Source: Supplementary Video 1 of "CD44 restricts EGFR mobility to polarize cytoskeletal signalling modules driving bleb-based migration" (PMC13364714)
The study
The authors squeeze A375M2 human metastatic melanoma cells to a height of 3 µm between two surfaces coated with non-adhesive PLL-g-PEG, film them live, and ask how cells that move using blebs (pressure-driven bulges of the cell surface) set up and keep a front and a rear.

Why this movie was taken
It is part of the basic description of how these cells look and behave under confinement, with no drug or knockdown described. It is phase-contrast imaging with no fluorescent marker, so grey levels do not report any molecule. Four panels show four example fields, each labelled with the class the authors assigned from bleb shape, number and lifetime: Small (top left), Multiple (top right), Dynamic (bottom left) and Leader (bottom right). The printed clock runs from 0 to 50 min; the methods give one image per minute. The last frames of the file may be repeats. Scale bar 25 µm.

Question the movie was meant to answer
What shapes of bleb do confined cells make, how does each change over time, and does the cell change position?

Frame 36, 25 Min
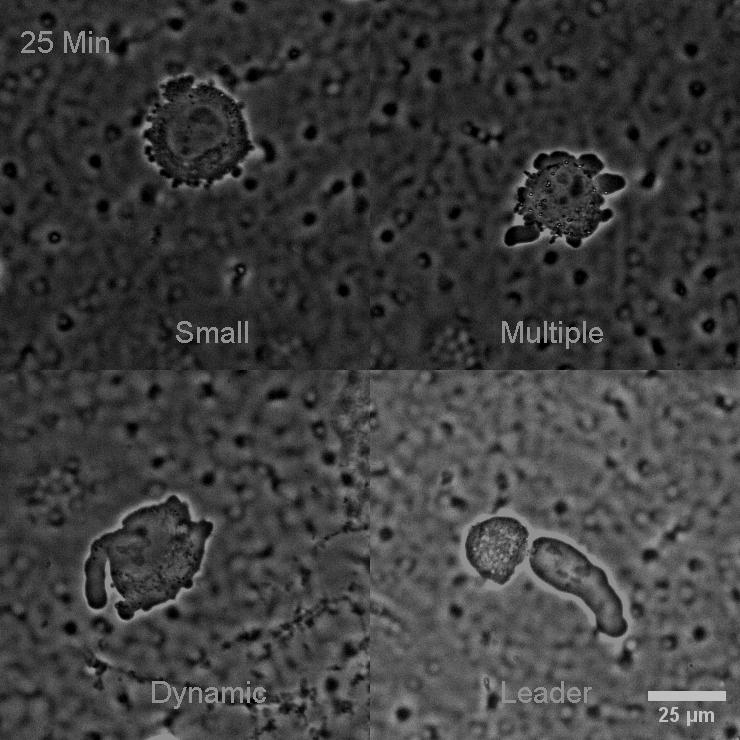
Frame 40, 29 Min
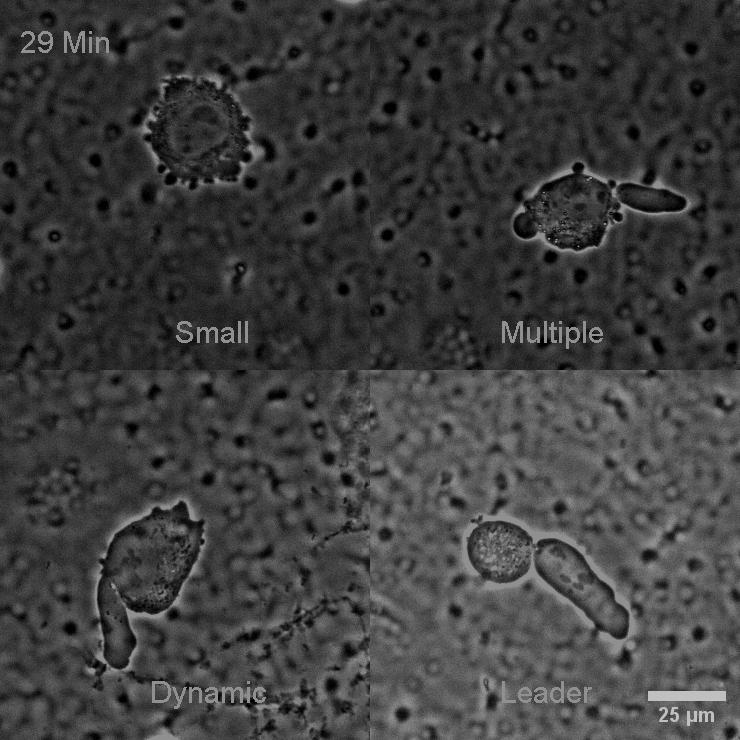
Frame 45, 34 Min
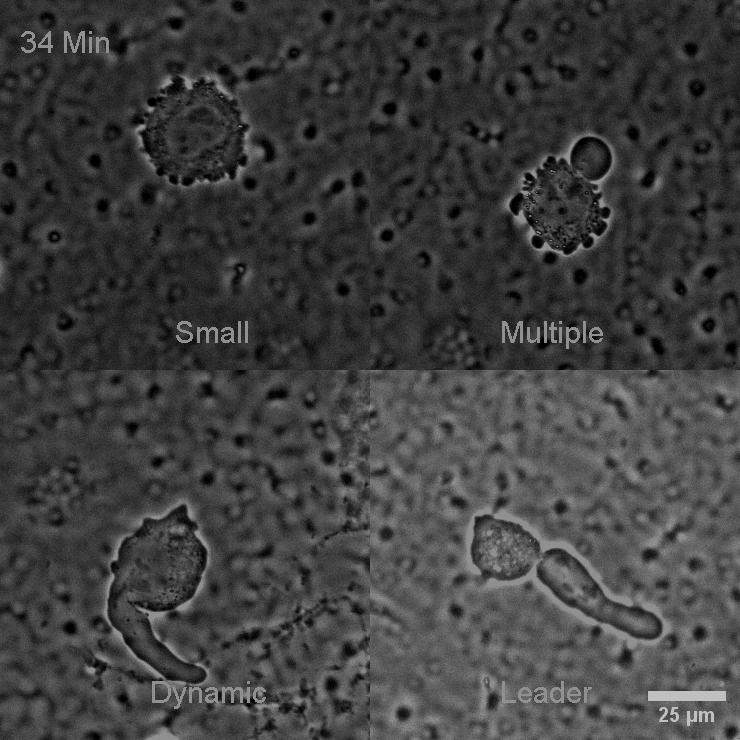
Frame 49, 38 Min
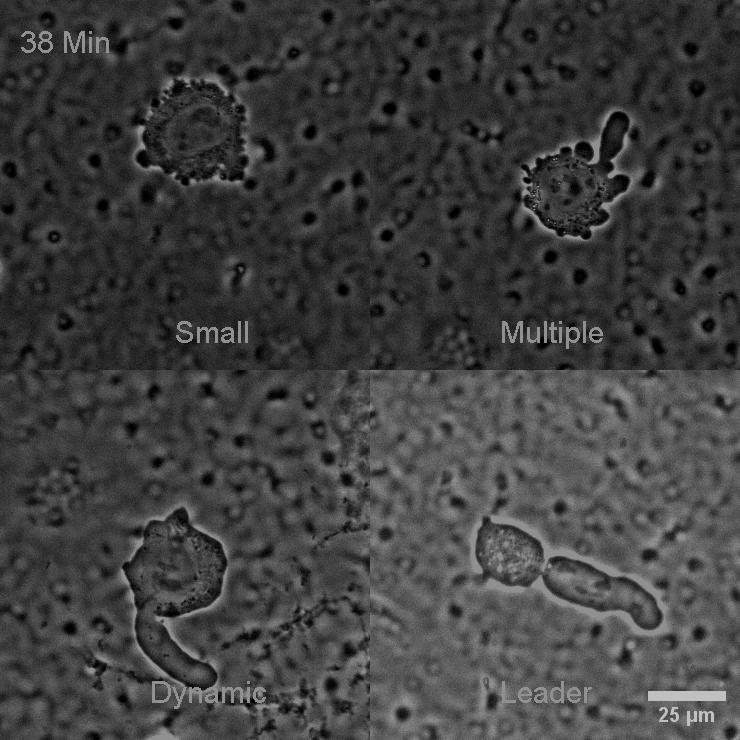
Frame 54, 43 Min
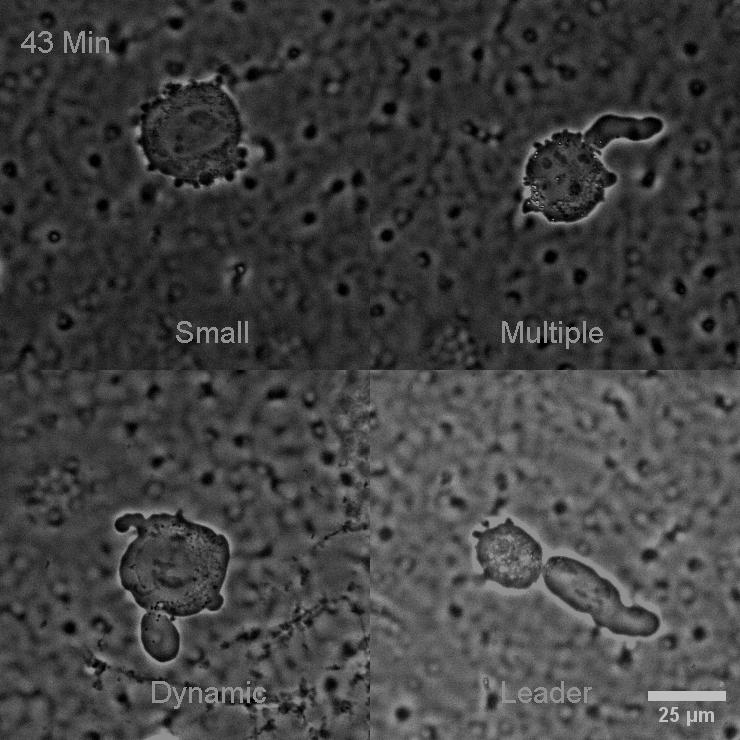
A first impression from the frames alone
Each new Dynamic front bursts within about a minute of the old one emptying, twice, about 22 min apart. Seen: the first bleb is a small knob at 24 min and a bleb over 20 µm long appears at 25. The second is a knob at 45, gone by 46, and a third about 28 µm long appears at 47. Before both bursts the body broadens and its edge becomes irregular with shallow bulges or small blebs, and it narrows as the third bleb fills. Inference: this may be a relaxation cycle. Returning cytoplasm or membrane loads the body until its weakest cortex fails, so front loss could trigger front formation. The new site is not fixed: the near flank the first time, the opposite side the second. This suggests that volume sets the timing and cortex sets the place. Two events in one cell could be coincidence.

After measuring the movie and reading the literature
Old bleb retracts, body swells, new bleb forms
In one squeezed melanoma cell, twice, a large bulge drained into the cell body, the body widened and a new bulge appeared within about a minute; but across six cells only 4 of 8 such drainings were followed by a prompt new bulge, so refilling alone does not set off the next one.

Against the trigger idea first: I counted by eye 8 drainings of a main bleb in 6 cells, and a new elongated bleb followed promptly in only 4 of 8. Body area, traced in 6 of them, rose in all 6, so swelling does not tell which cells will bleb again. Lag statistics, volume conservation and cortex imaging were not or could not be done.

The sequence itself is real in the Dynamic cell. A long bleb is a knob at 24 min and a new bleb stands on the near flank at 25; that one is gone at 46 and a third stands on the opposite side at 47. No splice or repeat explains it. Body area goes 603→875→794 and 718→1029→802 µm². But a remnant of the first bleb is still present at 25 min, side blebs inflate the 875 figure, and at 0-4 min two blebs exchange with overlap. Complete emptying came first in 1 of 2.

Elsewhere, the +EGF cell repeats it once (404→580→435) and the erlotinib cell once (407→635→421), though near the old site. The same erlotinib cell then drains again, reaches 721 and stays at 721-849 for at least 20 frames without a new elongated bleb; an EGFR-siRNA cell rises from 583 to about 800 with none; a CD44-siRNA cell absorbs its bleb and stays round; a starved cell shows only small or brief thin protrusions for over ten minutes. All non-replacing cells were perturbed and there are no matched untreated drainings, so refilling may still contribute in untreated cells, of which I have one.

My reading, about 60%, is that retraction returns contents to the body and that some other state, plausibly cortical contractility, decides whether and where a bleb forms. That cause is untested here. Body area also kept rising in the erlotinib cell after its bleb was gone, so area is not a clean volume measure, and its one replacement argues against a simple EGFR gate.

The paper pictures this cell at 0, 25 and 50 min and defines Dynamic blebs by lifetime; I found no measurement of succession, but later figures were not opened. The nearest paper I opened, on zebrafish germ cells, already shows inflation paired with retraction at constant volume. What remains is a small new example and a testable idea.

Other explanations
Readings overlap, so figures do not sum to one.
1. Refilling triggers the next front (first reader). For: Dynamic 2 of 2, +EGF 1 of 1, erlotinib 1 of 2. Against: 4 of 8 drainings unreplaced; the same erlotinib cell burst after 635 µm² yet stayed bleb-free at 721-849; EGFR-siRNA2 583 to about 800 with no burst; Dynamic bursts at 875 and 1029, no common threshold; overlapping exchange at 0-4 min. Not excluded as a contributory condition in untreated cells, which is one cell here. As sufficient trigger about 5%; as contributor about 25%.
2. A common rise in contractility both drives the bleb back and opens a new site. For: small blebs break out while the old one is still draining; in +EGF two blebs shorten before a third appears (frames 34-37). Against: no tension or myosin readout; small blebs also break out in the starved and EGFR-siRNA2 cells that made no replacement. About 30%.
3. Competition, the new bleb draining the old. For: overlap at 0-4 and 25 min. Against: at 46 min the old bleb is gone before the new is seen. About 15%.
4. Coincidence in a frequently blebbing cell. Two events cannot exclude it and no shuffle was run. About 20%.
5. Splice, repeat or drift artefact. Frame differences smooth across both events. Under 3%.

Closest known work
Nearest opened: PMC6391022 (passages read). In zebrafish germ cells a bleb inflates at constant total volume while other parts of the cell retract, also when many blebs form in all directions. Same: retraction in one place accompanies inflation in another. Different: cell type, in vivo, and no serial replacement of one long bleb. What is left as new: one confined melanoma cell with two replacements and traced body area, and single-cell examples where refilling is not followed by a bleb.
PMC13364714 (source, opened): same cell pictured, cycle and lifetime defined.
PMC4328143 (passages): contractility fluctuations create a stable bleb; not serial replacement.
PMC4522647 (passages): A375 leader blebs; Eps8-depleted confined cells stay round with small blebs; U0126 retracts leader blebs.
PMC8253594 (passages): ADF and cofilin-1 needed for bleb retraction in A375-M2; I found no succession test in the passages read.
PMC4632591, PMC5532237 (search abstracts only): retraction model; site selection from geometry.

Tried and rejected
Whole-cell halo filling leaked. Marker-watershed bleb areas gave zeros where a bleb is plainly visible, so were dropped. Lag statistics not attempted. Not counted as drainings: Control siRNA2, whose new bleb grows from the old one's tip (frames 20-22); the Multiple cell, whose round bleb re-elongates (frames 45-50); earlier +EGF exchanges with two or more blebs present (frames 15-18, 25-28, 35-38), where new blebs appear while old ones persist. These show that new elongated blebs also form without complete emptying. Counted but imperfect: CD44-siRNA1, absorbed through a wide neck; erlotinib frames 11-12, where the new bleb is near the old site; the +EGF 580 µm² outline includes some of the old knob. The tracer was checked only by overlay.

